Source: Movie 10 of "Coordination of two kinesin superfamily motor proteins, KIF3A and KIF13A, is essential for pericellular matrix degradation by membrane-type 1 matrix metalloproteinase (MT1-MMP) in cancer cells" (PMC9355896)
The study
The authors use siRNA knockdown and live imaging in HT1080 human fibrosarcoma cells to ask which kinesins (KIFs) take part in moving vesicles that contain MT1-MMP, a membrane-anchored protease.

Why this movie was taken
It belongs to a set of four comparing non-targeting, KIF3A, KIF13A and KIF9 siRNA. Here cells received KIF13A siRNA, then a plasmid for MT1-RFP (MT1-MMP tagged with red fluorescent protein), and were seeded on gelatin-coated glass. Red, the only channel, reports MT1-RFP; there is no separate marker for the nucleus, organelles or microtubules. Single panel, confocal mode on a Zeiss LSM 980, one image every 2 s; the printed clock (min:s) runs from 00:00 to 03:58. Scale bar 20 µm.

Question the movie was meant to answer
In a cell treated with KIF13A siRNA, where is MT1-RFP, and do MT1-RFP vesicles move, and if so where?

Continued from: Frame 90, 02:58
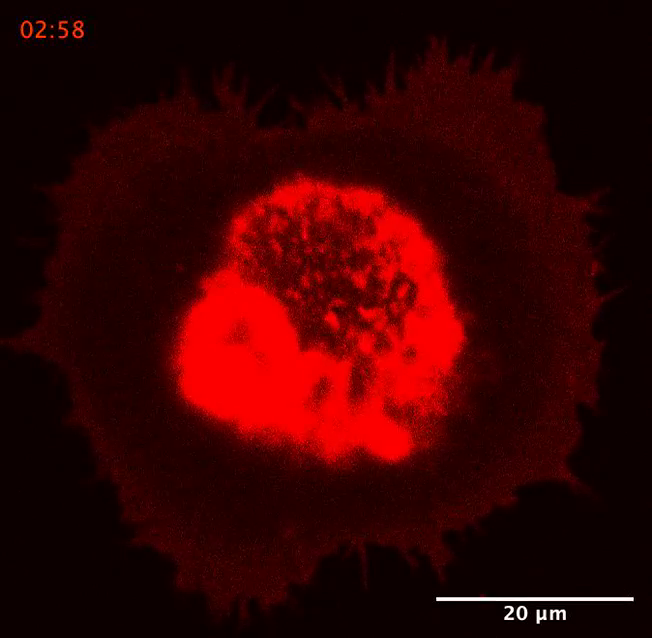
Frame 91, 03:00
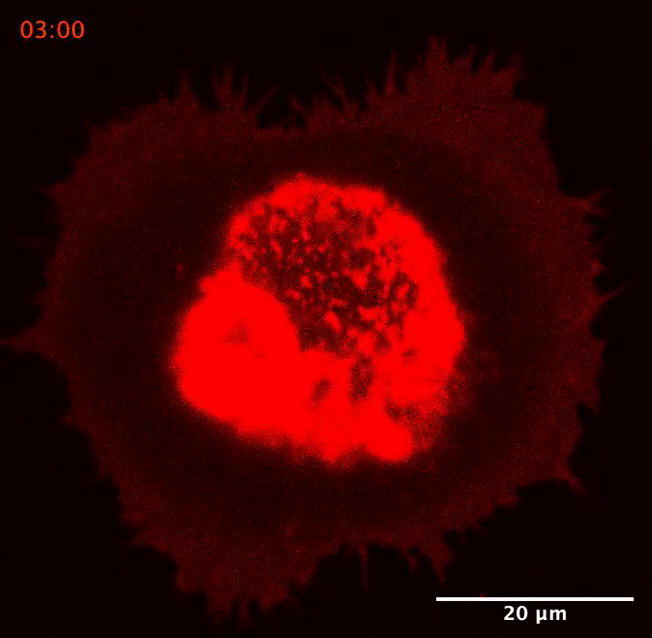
The cell keeps its MT1-RFP in the central mass over these 2 s, with no vesicle leaving it; a kinesin-driven run would cover only about 2 µm, so this is not a real test of long-range transport. The fine spots in the darker zone sharpen together in much the same pattern, the faint spot beside the mass brightens in place, and the second dim gap in the saturated lobe nearly fills in. Such a joint reversal of the 02:58 changes supports a small shift in focus or signal rather than membrane being exported and replaced. The ring-like piece and larger strands stay put, and the gap below the darker zone remains open with only weak signal inside it, so its bright piece has not clearly returned.

At the margin, the small MT1-RFP streak seen at 02:58 is still present at the base of a short protrusion and looks rounder. It does not travel, so a membrane fold or local vesicle at the edge remains likelier than fresh delivery from the mass. The spikes hardly change.

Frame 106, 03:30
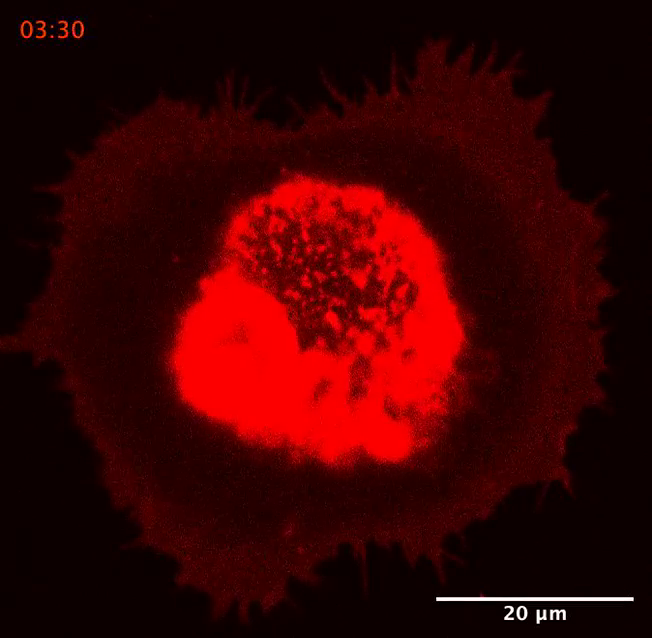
The cell keeps its MT1-RFP in the central mass for another 30 s, time enough for a kinesin-driven run at about 1 µm/s to reach the margin, yet no vesicle can be followed there. The faint spot beside the mass does move, but only about 1 µm, mostly between 03:08 and 03:20. It turns back along the mass, partly retracing its earlier creep, moves partly outward, then stops. At roughly 0.1 µm/s or less, this again fits a loosely tethered vesicle better than a processive run.

At the edge of the mass by the upper lamella, a faint MT1-RFP protrusion appears by about 03:04, reaches only about 1 µm, and fades by 03:14. Another shows about 1.5 µm along the edge from 03:16, fluctuates, and is a small spot or short tip by 03:30. These may be short tubules or buds that start from the mass without elongating; none travels away. The fine spots, curved patch and a pair of structures near the lower margin sharpen in place, suggesting focus.

Some marginal spikes shorten while others extend, so the edge remodels without visible MT1-RFP delivery. Retention remains consistent with KIF13A loss, without proving it.

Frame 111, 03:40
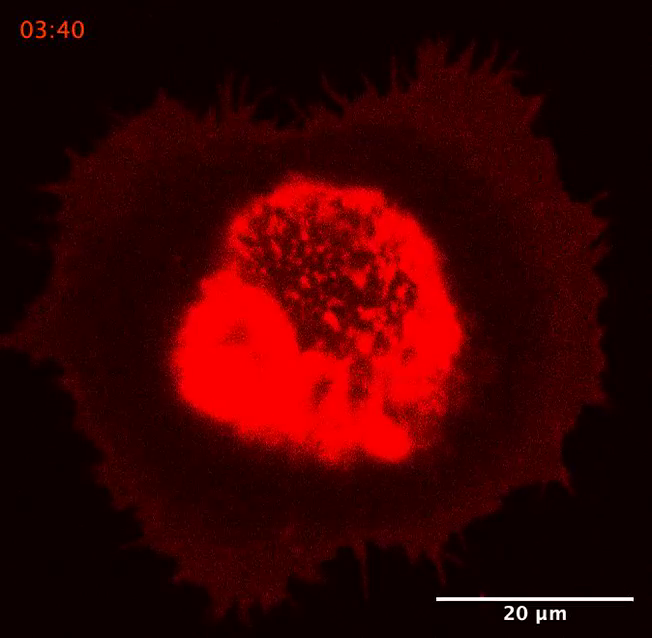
The cell keeps its MT1-RFP in the central mass for another 10 s, and no vesicle can be followed outward, although a kinesin-driven run at about 1 µm/s could cover most of the way to the margin. The small protrusion at the edge of the mass near the upper lamella is no longer distinct by 03:40 and leaves no outward track. It may have drawn back into the mass or slipped out of plane, so it gives no evidence of export.

The fine spots soften while the larger strands and ring-like piece hold their places. The faint spot beside the mass, the pair near the margin and the curved patch all fade without travelling, which again suggests a small loss of focus or signal. MT1-RFP also partly fills the gap below the darker zone, probably as membranes shift locally or through the plane.

At the margin, a short point sharpens at one upper corner while a thin lower spike becomes indistinct, so modest edge remodelling probably continues.

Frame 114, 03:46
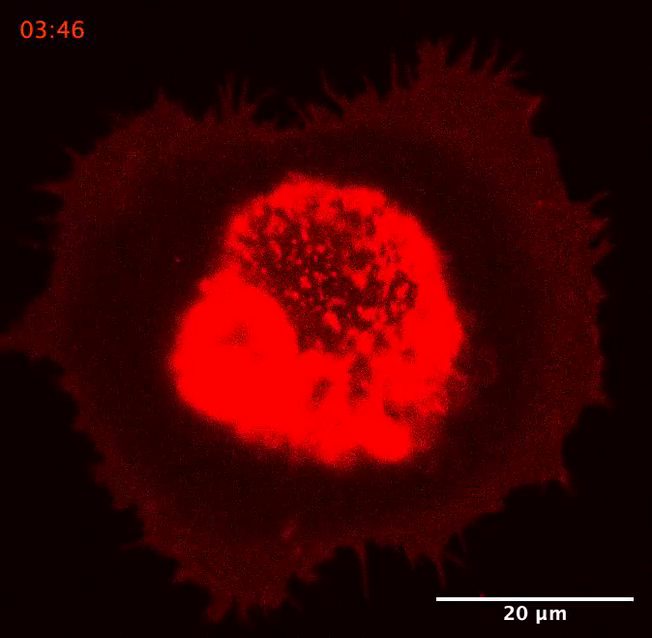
The cell keeps its MT1-RFP in the central mass over these 6 s, and no vesicle can be followed outward, though a kinesin-driven run at about 1 µm/s would cover only about 6 µm. The fine spots in the darker zone sharpen step by step, while the faint spot beside the mass and the curved patch on the opposite side return where they were before. This joint recovery supports the view that their fading by 03:40 was a small loss of focus or signal, with the vesicle-like spot still paused or tethered.

In the lower lamella, 7–8 µm from the mass, the elongated MT1-RFP patch that makes up a pair with the marginal spot brightens sharply by 03:44, to more than it showed earlier, and does not travel. It has been in this place since the start of the movie, so a stationary membrane structure, perhaps a fold, tubule or surface patch gathering protein, is likelier than newly delivered cargo. The gap below the darker zone partly reopens, probably as membranes shift locally or through the plane. The marginal spikes hardly change.

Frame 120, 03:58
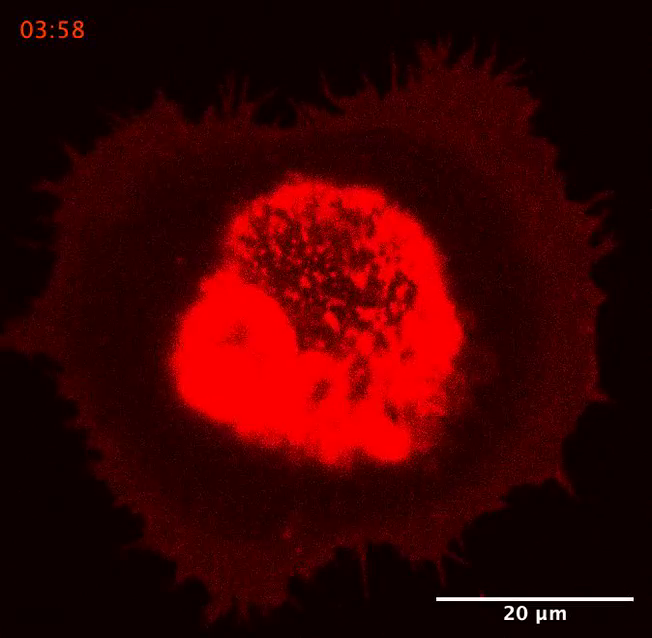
The cell ends the movie with its MT1-RFP still in the central mass; in these 12 s, enough for a kinesin at about 1 µm/s to cover most of the way to the margin, no vesicle can be followed outward. The gap below the darker zone opens further and a small MT1-RFP piece shows inside it again, probably a compartment shifting locally or returning to the plane. The fine spots and curved patch soften slightly by 03:58, while the faint spot beside the mass stays within about 0.3 µm.

In the lower lamella, the elongated patch becomes more compact and is now brighter than at any earlier time, still in place, with the marginal spot about 2 µm away and equally still. A stationary membrane compartment or surface patch now seems likelier than a fold. One lower-corner spike appears to lengthen slightly.

Across almost four minutes, the few peripheral structures creep by a few micrometres at most or stay put while the edge remodels. This is consistent with KIF13A supporting outward MT1-MMP transport, but saturation, overexpression and the limits of a single cell prevent proof.

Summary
HT1080 cells are known to send newly made and recycled MT1-MMP toward the surface in vesicles carried along microtubules, largely by kinesins. In this cell, given KIF13A siRNA, most MT1-RFP stays in a dense central mass about 30 µm wide from 00:00 to 03:58. The mass probably contains ER, Golgi and endosomes. Its larger strands and ring-like piece persist, while fine spots in its darker zone repeatedly soften and sharpen, together with structures elsewhere in the cell, so mostly through small focus or signal changes. Membrane in the gap below that zone probably also shifts locally.

Two peripheral structures move, both slowly. A vesicle-like spot about 3 µm outside the mass is still until about 02:20, creeps nearly 2 µm along the mass by 03:04 at about 0.05 µm/s, turns back about 1 µm by 03:28 and stops. A diffuse patch in the lower lamella appears at 01:14, moves about 2.5 µm, mainly around the mass, at up to 0.1 µm/s, turns back and fades by 02:14. A spot near the lower margin never moves, and an elongated patch beside it brightens in place. Protrusions from the mass reach only about 1 µm (03:04–03:30). Marginal spikes extend and withdraw throughout, so the edge remains active while the internal pool hardly redistributes.

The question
The movie answers this partly. MT1-RFP is mainly central, with weak signal along the lamella and spikes and a few faint peripheral structures. No vesicle can be followed from the mass to the margin (8–17 µm), even over intervals long enough for a kinesin at about 1 µm/s (00:46–01:10, 01:26–01:54, 03:00–03:30), and over the whole movie even the 0.35 µm/s measured for MT1-MMP vesicles in macrophages (PMC10494930) would suffice. The movers creep at 0.1 µm/s or less and mostly go around the mass. In the movie of a cell given non-targeting siRNA, by contrast, many more MT1-RFP vesicles are visible outside the centre, and MT1-RFP tubules grow out of it; vesicles as bright as those would probably have been noticed here. Visible long-range transport is therefore rare or absent in this cell, but saturation hides traffic within the mass, and dim or out-of-focus vesicles could be missed. One cell per condition, without a measure of knockdown, cannot show that KIF13A loss is the cause.

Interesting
First, long tubules are missing. In the non-targeting cell, late in its movie, one extends from the central pool by more than 10 µm at roughly 0.4 µm/s, while here protrusions stop at about 1 µm. KIF13A is known to generate recycling-endosome tubules in other cells (PMC9081326), so failed tubule extension would be a fitting explanation, but this is a guess from two cells. Rab11 or Rab22A markers, more cells and siRNA-resistant KIF13A rescue would test it.

Second, the slow movers reverse direction. They may be tethered vesicles, cargo on weakly active motors, or membrane carried by actin flow. Confidence is low, because there are only two. Microtubule and actin markers, with brief nocodazole, could separate these.

Third, the outer lamella carries about one and a half times the MT1-RFP of the zone around the mass, after background is removed. The cells of the three companion movies show a similar though weaker difference, so it is not special to KIF13A siRNA. Surface protein may lie there, or a thin lamella may bring both membranes into focus. Surface antibody labelling, TIRF and a general membrane marker would test it. The mass itself, a smooth saturated lobe beside a reticulated darker zone, keeps its architecture throughout; its identity needs nuclear, ER and Golgi markers and lower exposure.

